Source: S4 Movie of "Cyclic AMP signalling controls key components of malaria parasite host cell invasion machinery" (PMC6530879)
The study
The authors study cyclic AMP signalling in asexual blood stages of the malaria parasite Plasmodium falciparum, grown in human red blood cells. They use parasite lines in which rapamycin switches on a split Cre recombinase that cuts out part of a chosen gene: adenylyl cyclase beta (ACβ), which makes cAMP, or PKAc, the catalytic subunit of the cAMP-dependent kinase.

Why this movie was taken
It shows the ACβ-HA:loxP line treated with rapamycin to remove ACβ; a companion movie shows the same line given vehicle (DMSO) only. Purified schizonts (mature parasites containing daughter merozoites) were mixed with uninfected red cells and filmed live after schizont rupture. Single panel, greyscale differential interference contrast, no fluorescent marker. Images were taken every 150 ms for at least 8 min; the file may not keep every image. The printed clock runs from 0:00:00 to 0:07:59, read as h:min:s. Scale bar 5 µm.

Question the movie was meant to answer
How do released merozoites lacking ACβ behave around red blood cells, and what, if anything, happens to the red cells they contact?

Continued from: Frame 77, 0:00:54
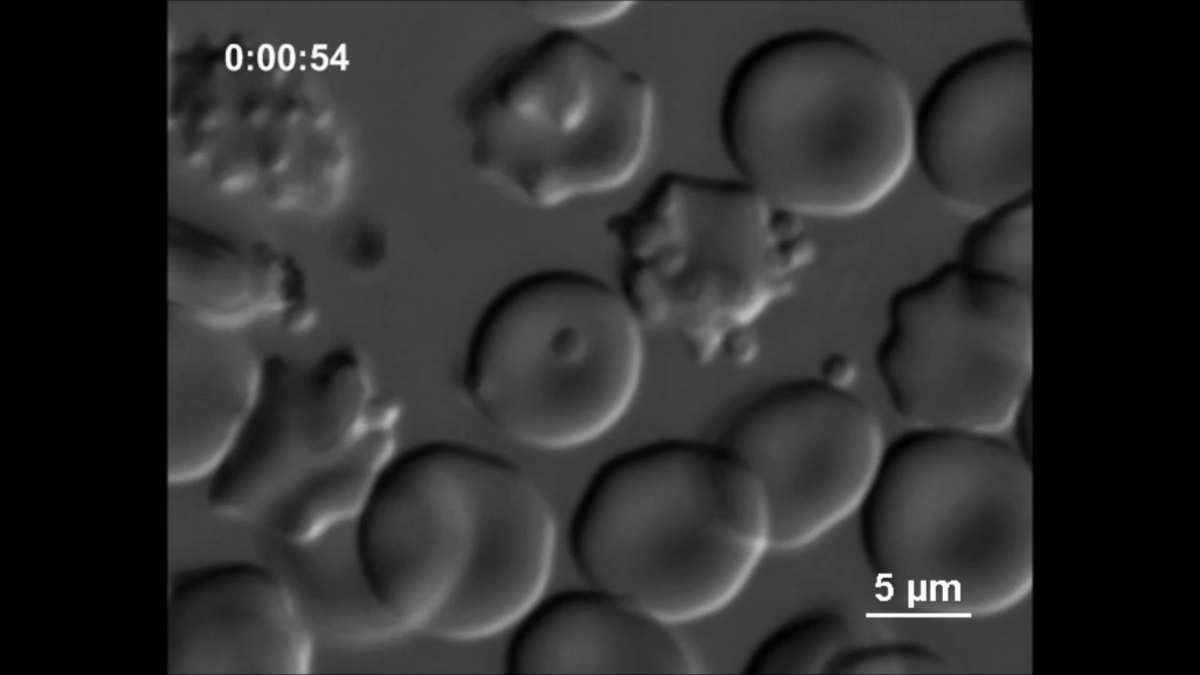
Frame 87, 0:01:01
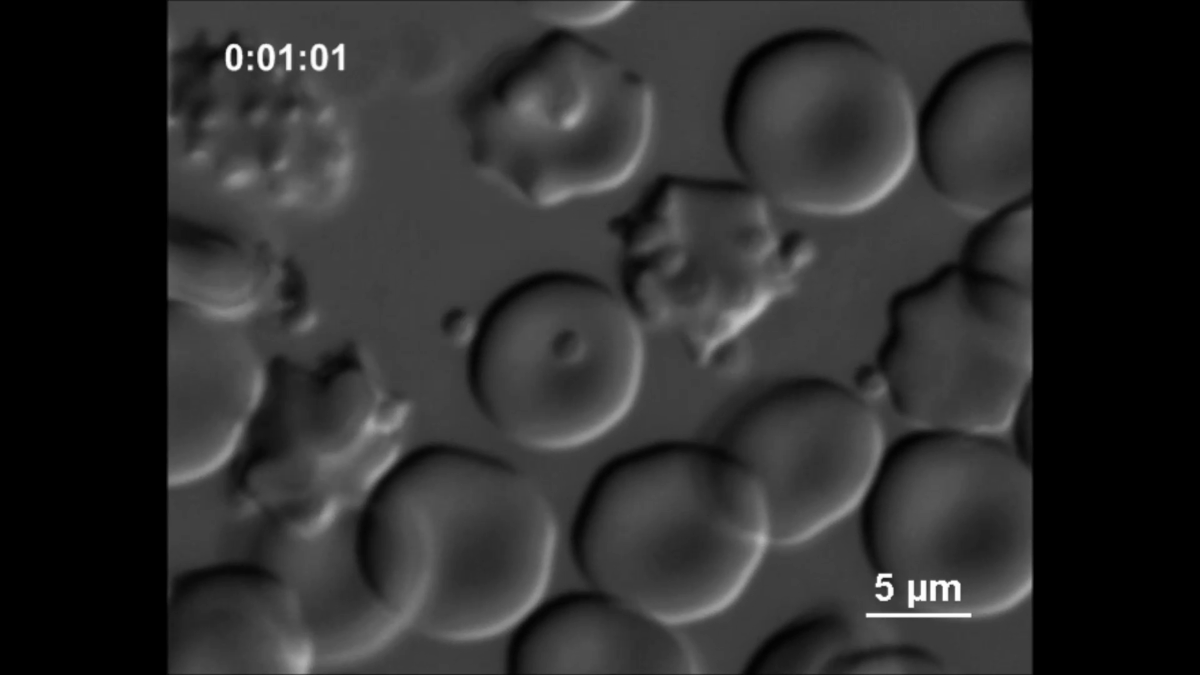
The left-hand red cell has probably moved from being pulled into a lasting echinocytic response. Instead of rebounding, its broad arms shorten and break up into smaller lobes, beginning with a new fold far from the merozoite by 57 s; by 61 s the whole cell is compact and crumpled. Ion and water loss could drive this, although continued pulling cannot be excluded. A rounded body, probably the merozoite, still protrudes at the notch, so the host reaction is proceeding without recognisable entry.

On the smooth neighbour, the kink disappears as a merozoite comes into focus at that margin by 57 s, then moves clear of it by 60 s and lies higher along the edge at 61 s. If it is the one that left the face, it slipped off rather than beginning to indent, and its hold was weak. The other stays quietly on the face.

The free merozoite leaves its smooth cell for the right-hand scalloped one, again without deforming either. Fewer bodies are distinct on the central cell's rim, through detachment, movement or defocus; entry cannot be inferred.

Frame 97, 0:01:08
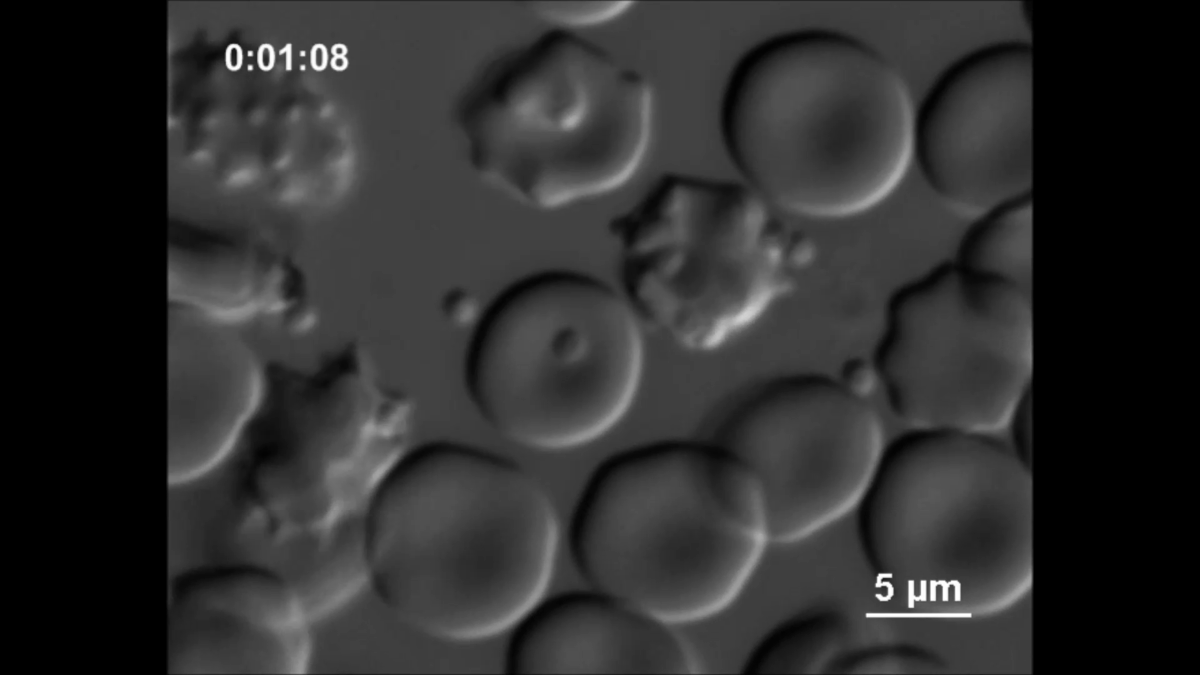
The left-hand red cell is holding its new shape, which strengthens the case for echinocytosis over another bout of pulling. Its earlier deformations sprang back within seconds, but this one has lasted about 20 s, and by 68 s small spikes and folds roughen its lower margin, away from the merozoite. A rounded body, probably the merozoite, still sits outside at the original notch, so this host has reacted without recognisable entry.

The central cell goes further along the same path: between 62 and 65 s its lower projection retracts, leaving a rounder, more compact cell covered in short bumps. Continued ion and water loss with membrane remodelling would fit. The round body by that projection is no longer distinct, but entry is not seen, and bodies remain outside the right rim.

The smooth neighbour keeps one quiet merozoite on its face and another beside its margin. The merozoite at the right-hand scalloped cell edges back toward the smooth cell, again deforming neither, so its hold is probably weak.

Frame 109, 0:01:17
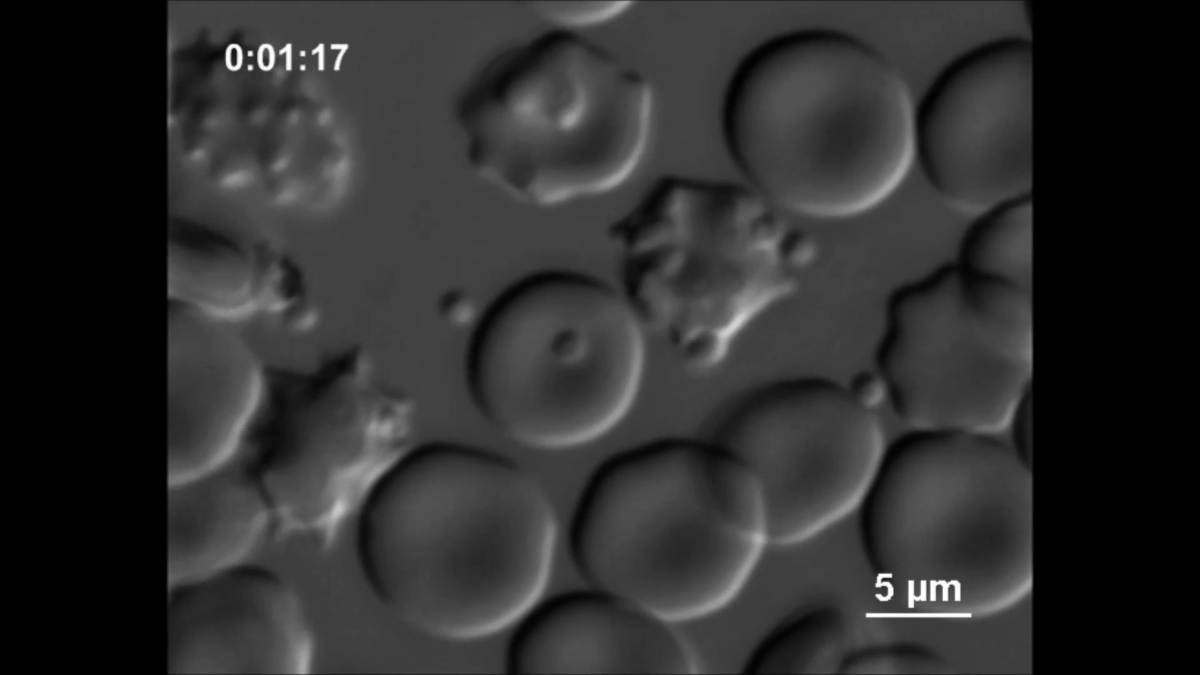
Both reacting red cells stay echinocytic, and the central one now shows more clearly that its parasites are still outside. A rounded body about the size of a merozoite emerges at its lower edge from about 70 s and stands out distinctly by 77 s, while another sharpens at the right rim. The body I lost at the lower projection at 68 s was therefore probably hidden or out of focus rather than internalised. Attachment seems to outlast the pulling phase without leading to entry, although a junction cannot be seen.

The left-hand cell keeps its crumpled form, with thin spikes along its lower margin and a probable merozoite still at the notch. Part of their added clarity comes from an overlapping red cell sliding away beneath it. That cell stays smooth despite the overlap, so the reaction remains confined to the host the merozoite has engaged.

The quiet merozoite on the smooth neighbour does not move or indent its host, and the one at the right-hand scalloped cell drifts back against it, again without deforming it.

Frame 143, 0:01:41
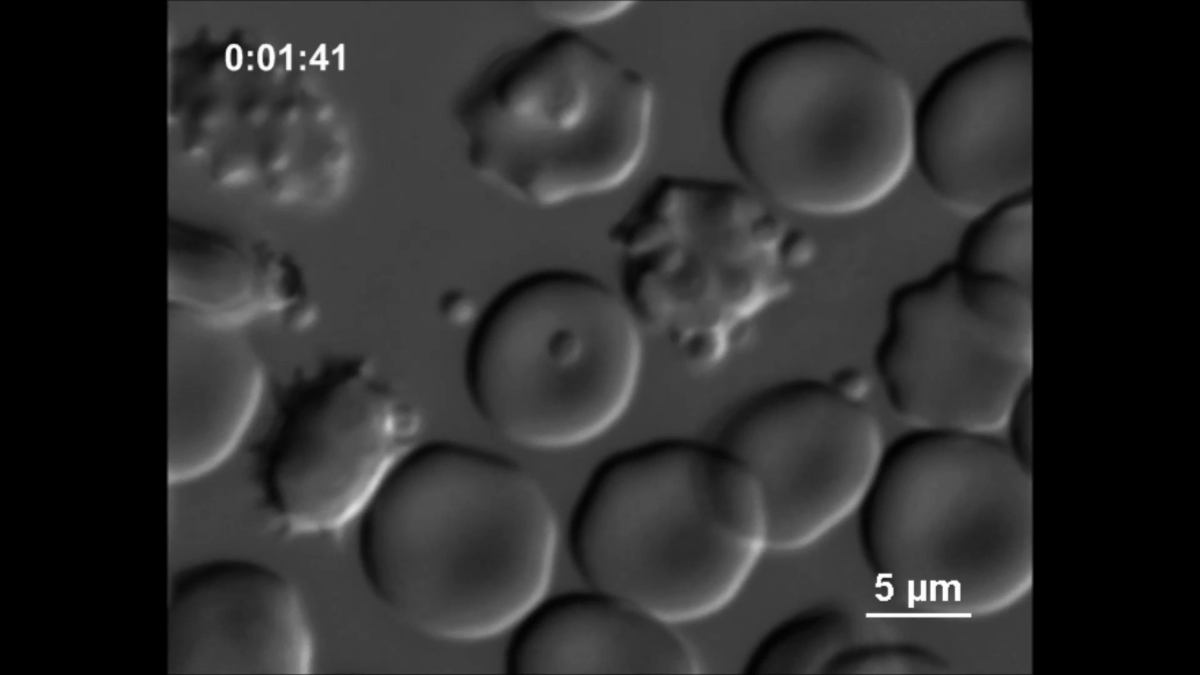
The left-hand red cell matures into a typical echinocyte, with host shape now changing smoothly rather than in bouts of pulling. Over about 24 s its broad folds fill out and its body becomes a smoother oval fringed with many short, fine spikes, even far from the parasite. Rhoptry lipids added to the outer membrane leaflet, the cause favoured in other work (PMC4344246), or loss of salt and water could drive this, but the movie measures neither. As the notch flattens, a round body, almost certainly the merozoite, stands out clearly beyond the margin. After more than 80 s with this host it is still outside, well beyond the usual time for entry, so failure between deformation and internalisation now looks likely without ACβ. Whether a junction formed cannot be seen.

The central cell becomes more compact as its lower-right projection shortens into knobs, with merozoite-sized bodies still outside. The merozoite near the right-hand scalloped cell shifts to the adjacent smooth cell and, like the one on the smooth neighbour's face, provokes no deformation.

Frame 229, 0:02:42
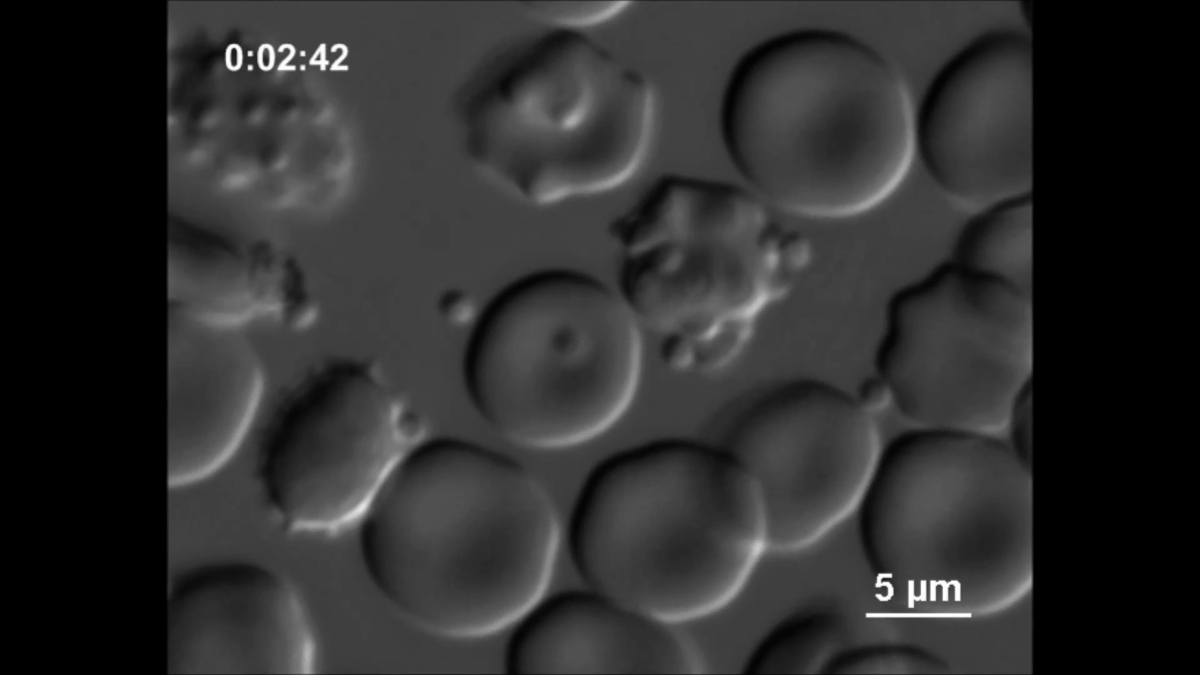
The left-hand red cell's echinocytosis is now shifting slowly: its body stays oval, but its spikes shorten over this minute, especially along the upper margin. This could be early recovery as ion and water balance returns, or progression toward a rounder, dehydrated form; regained smoothness would favour recovery. Its merozoite remains outside at the margin more than two minutes after first contact, so echinocytosis has neither ended attachment nor led to entry, strengthening the case for a block before internalisation.

The central cell keeps coarse folds above while its lower face smooths. From about 2:02 its lower projection remodels into a loop beside an exposed merozoite, probably a membrane fold or bleb, though clustered parasites could contribute. Other bodies remain outside its right rim.

The merozoite resting on the smooth cell beside the right-hand scalloped cell slides down into the gap between the two by 2:02, then stays without deforming either. Such easy sliding fits a weak hold. The smooth neighbour's face-attached merozoite also keeps its place; its fainter outline could be defocus and does not show entry.

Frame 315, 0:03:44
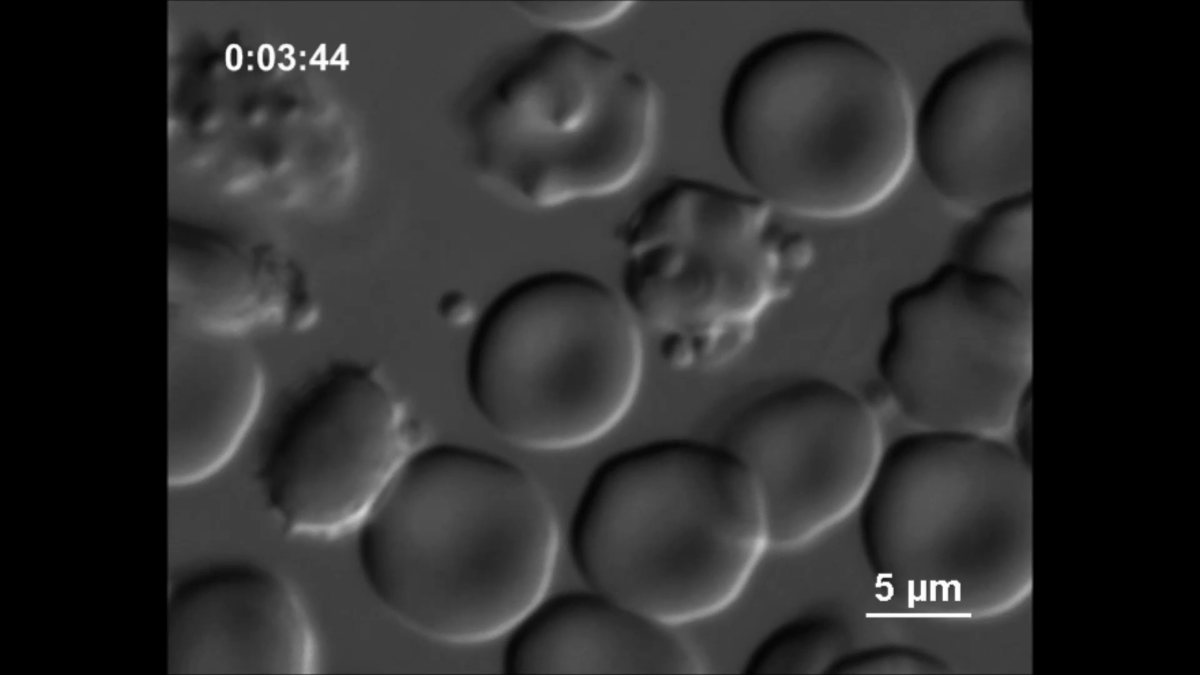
The two reacting red cells remain echinocytic through this minute, so the host response long outlasts the pulling that came before it. The left-hand cell stays oval with short spikes and regains no smooth margin, which gives no support to the early recovery I suggested. Its merozoite is still outside at the margin more than three minutes after contact, as expected if invasion without ACβ stalls before internalisation.

The central cell also keeps its coarse folds and its external bodies. The loop beneath it now looks more like a short row of rounded bodies, making clustered merozoites somewhat likelier than a bleb alone.

The smooth neighbour's quiet merozoite finally lets go. It holds nearly the same spot until about 3:26, then wanders more than 1 µm over the face while blurring into a pale ring, and is gone by 3:36. The host's margin and the other merozoite beside it stay sharp meanwhile, so this parasite is probably moving away from the surface rather than the focus shifting. Its host has neither dented nor crenated since the brief creasing at about 17 s, so detachment is much likelier than entry. This was probably one of the merozoites that made those creases, so a parasite that has pulled can stay bound for minutes and still fail.

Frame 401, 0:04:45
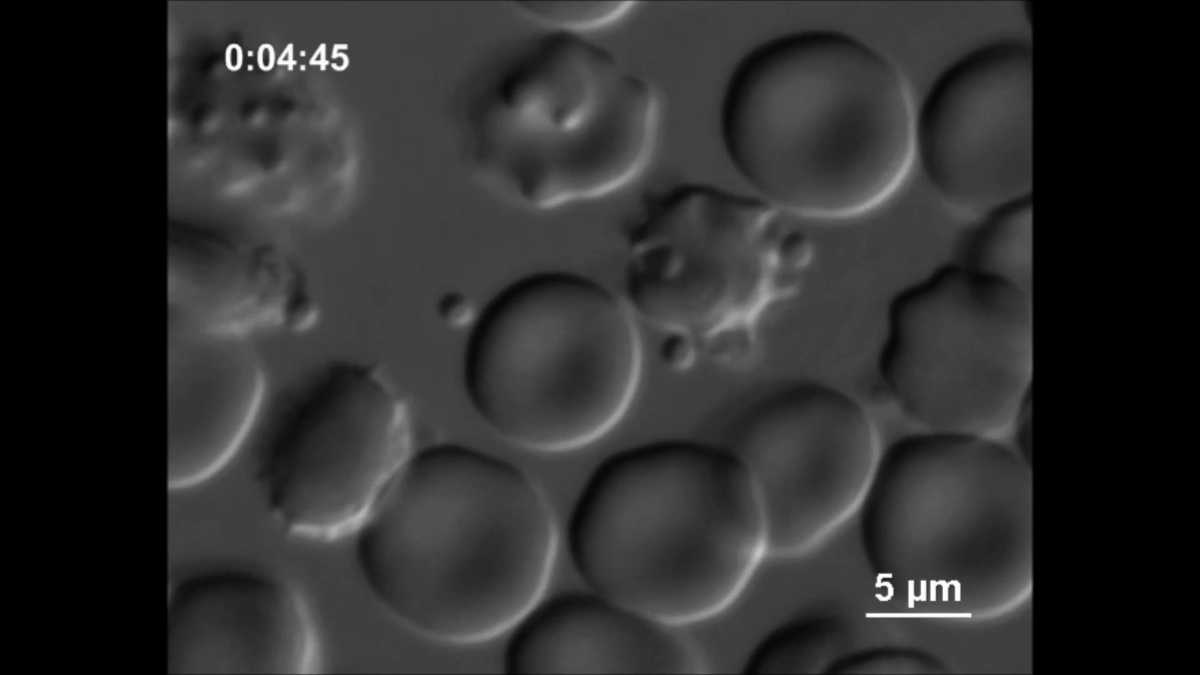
The central red cell's echinocytosis persists, but its membrane is still being remodelled below. The row of rounded bodies there shifts into finger-like folds by 4:05, a thin-rimmed closed loop by 4:25, then a pale rounded form beneath a pointed spike. This favours a flexible membrane fold or bleb over the merozoite cluster I preferred last time, though tilting could alter its outline. One merozoite beside it stays sharp and outside, apparently separated from the main body by a small gap, so a thin tether may hold it. Another remains at the right rim.

The left-hand cell stays oval and spiky, showing no recovery. Its merozoite, distinct at 3:44, fades by 3:54 and cannot be made out from 4:05. The margin there neither dents nor closes around it, and nearby spikes soften too, so defocus, host rotation or detachment is likelier than late entry. That cell therefore no longer gives direct evidence of continued attachment, but no internalisation is seen in either host.

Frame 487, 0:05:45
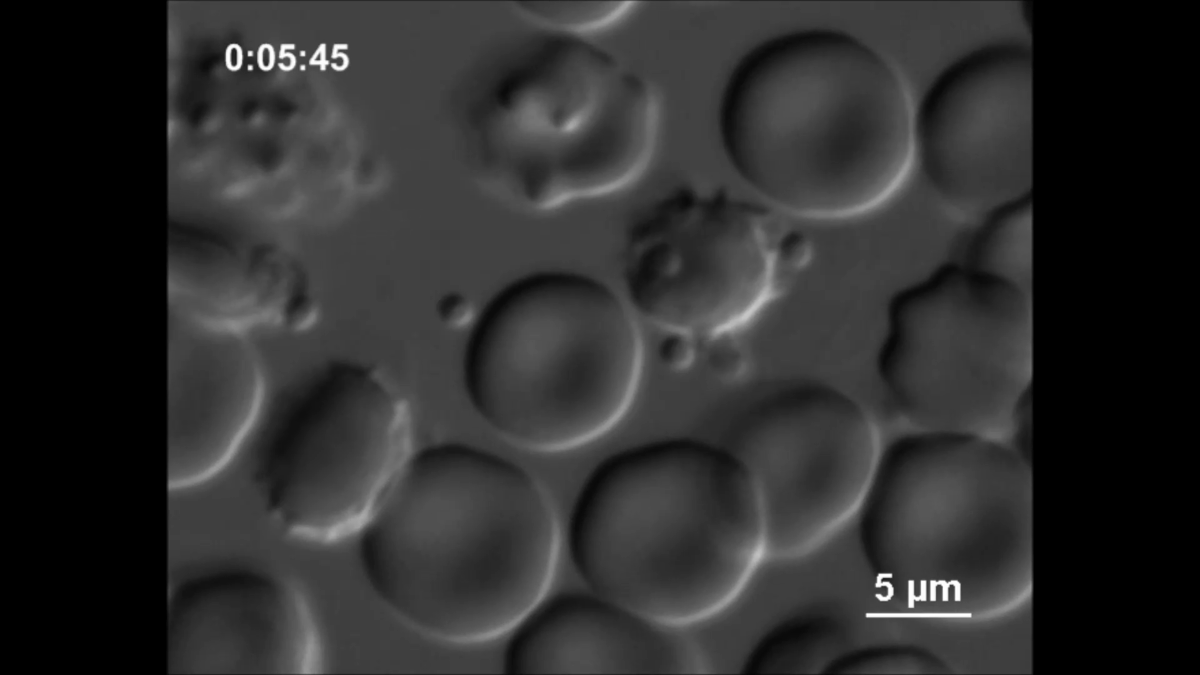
The central red cell moves further along the echinocyte path, becoming more compact and nearly round as its coarse folds disappear. The lower-right arms draw in from about 4:50 to 5:24, and by 5:45 the upper margin, previously folded, carries several short, fine spikes. This resembles progression toward a sphero-echinocyte rather than recovery; loss of salt, water or membrane area could account for it.

The retraction leaves its parasites more exposed. One merozoite stays in place at the lower edge and another at the right rim, where a smaller rounded body beside it could be a further parasite or a bleb. Narrow gaps from the host body suggest that thin tethers may hold them. The pale rounded form below loses its broad link to the cell and looks like a separate, defocused body; a shed vesicle or another merozoite is now likelier than the attached fold I favoured. A rounded feature on the cell's face could be a dimple or a merozoite, so it is not evidence of entry.

The left-hand cell stays spiky, and the smooth neighbour stays undeformed beside its marginal merozoite.

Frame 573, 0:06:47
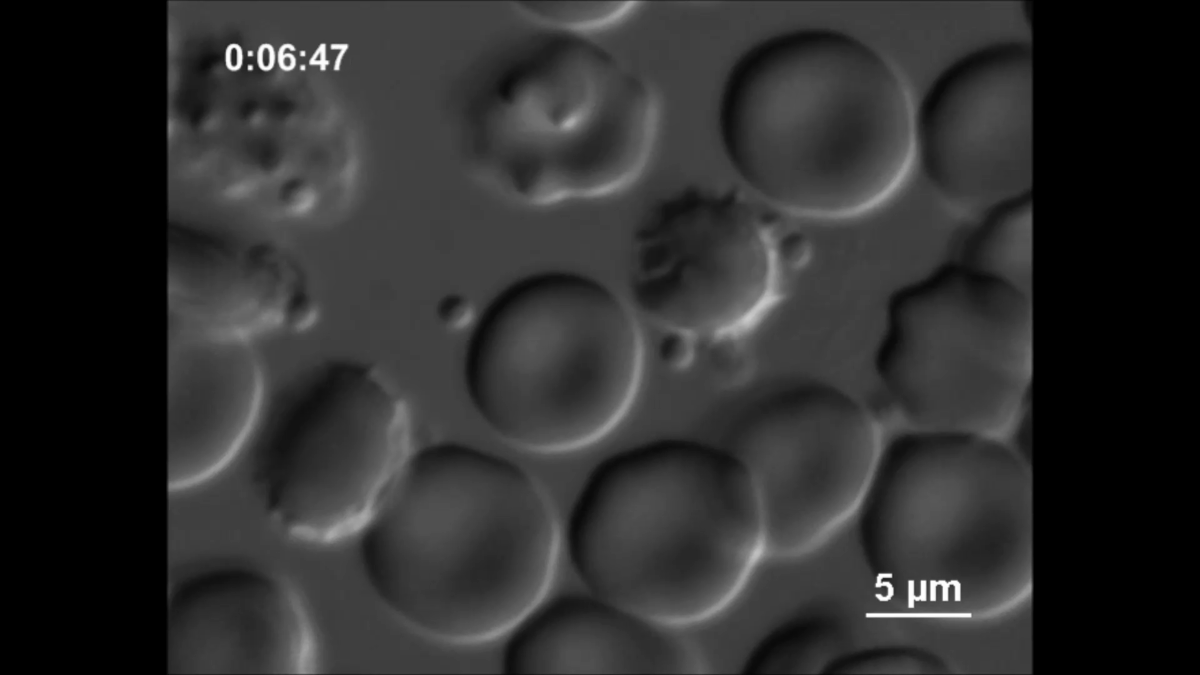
The central red cell's echinocytosis is still progressing, with no sign of recovery almost seven minutes after the parasites were released. The rounded feature on its face shifts toward the left margin by 5:55, becomes a pale ring, then breaks up from about 6:15 into short ridges and spikes. It was therefore probably a membrane dimple or fold rather than a merozoite, which removes one candidate for entry. Spikes now run from the upper margin down the left side of a nearly round body, fitting gradual membrane remodelling, though slight rotation could bring some into view.

The merozoites at its lower edge and right rim hold their places outside, so lasting association still does not lead to internalisation without ACβ. The pale body below stays faint and unresolved.

The left-hand cell remains spiky, and the smooth neighbour stays undeformed beside its merozoite. A merozoite-sized body drifts in from the medium and settles by 6:15 against the heavily crenated cell at the upper left, showing that some parasites are still unattached six minutes on.

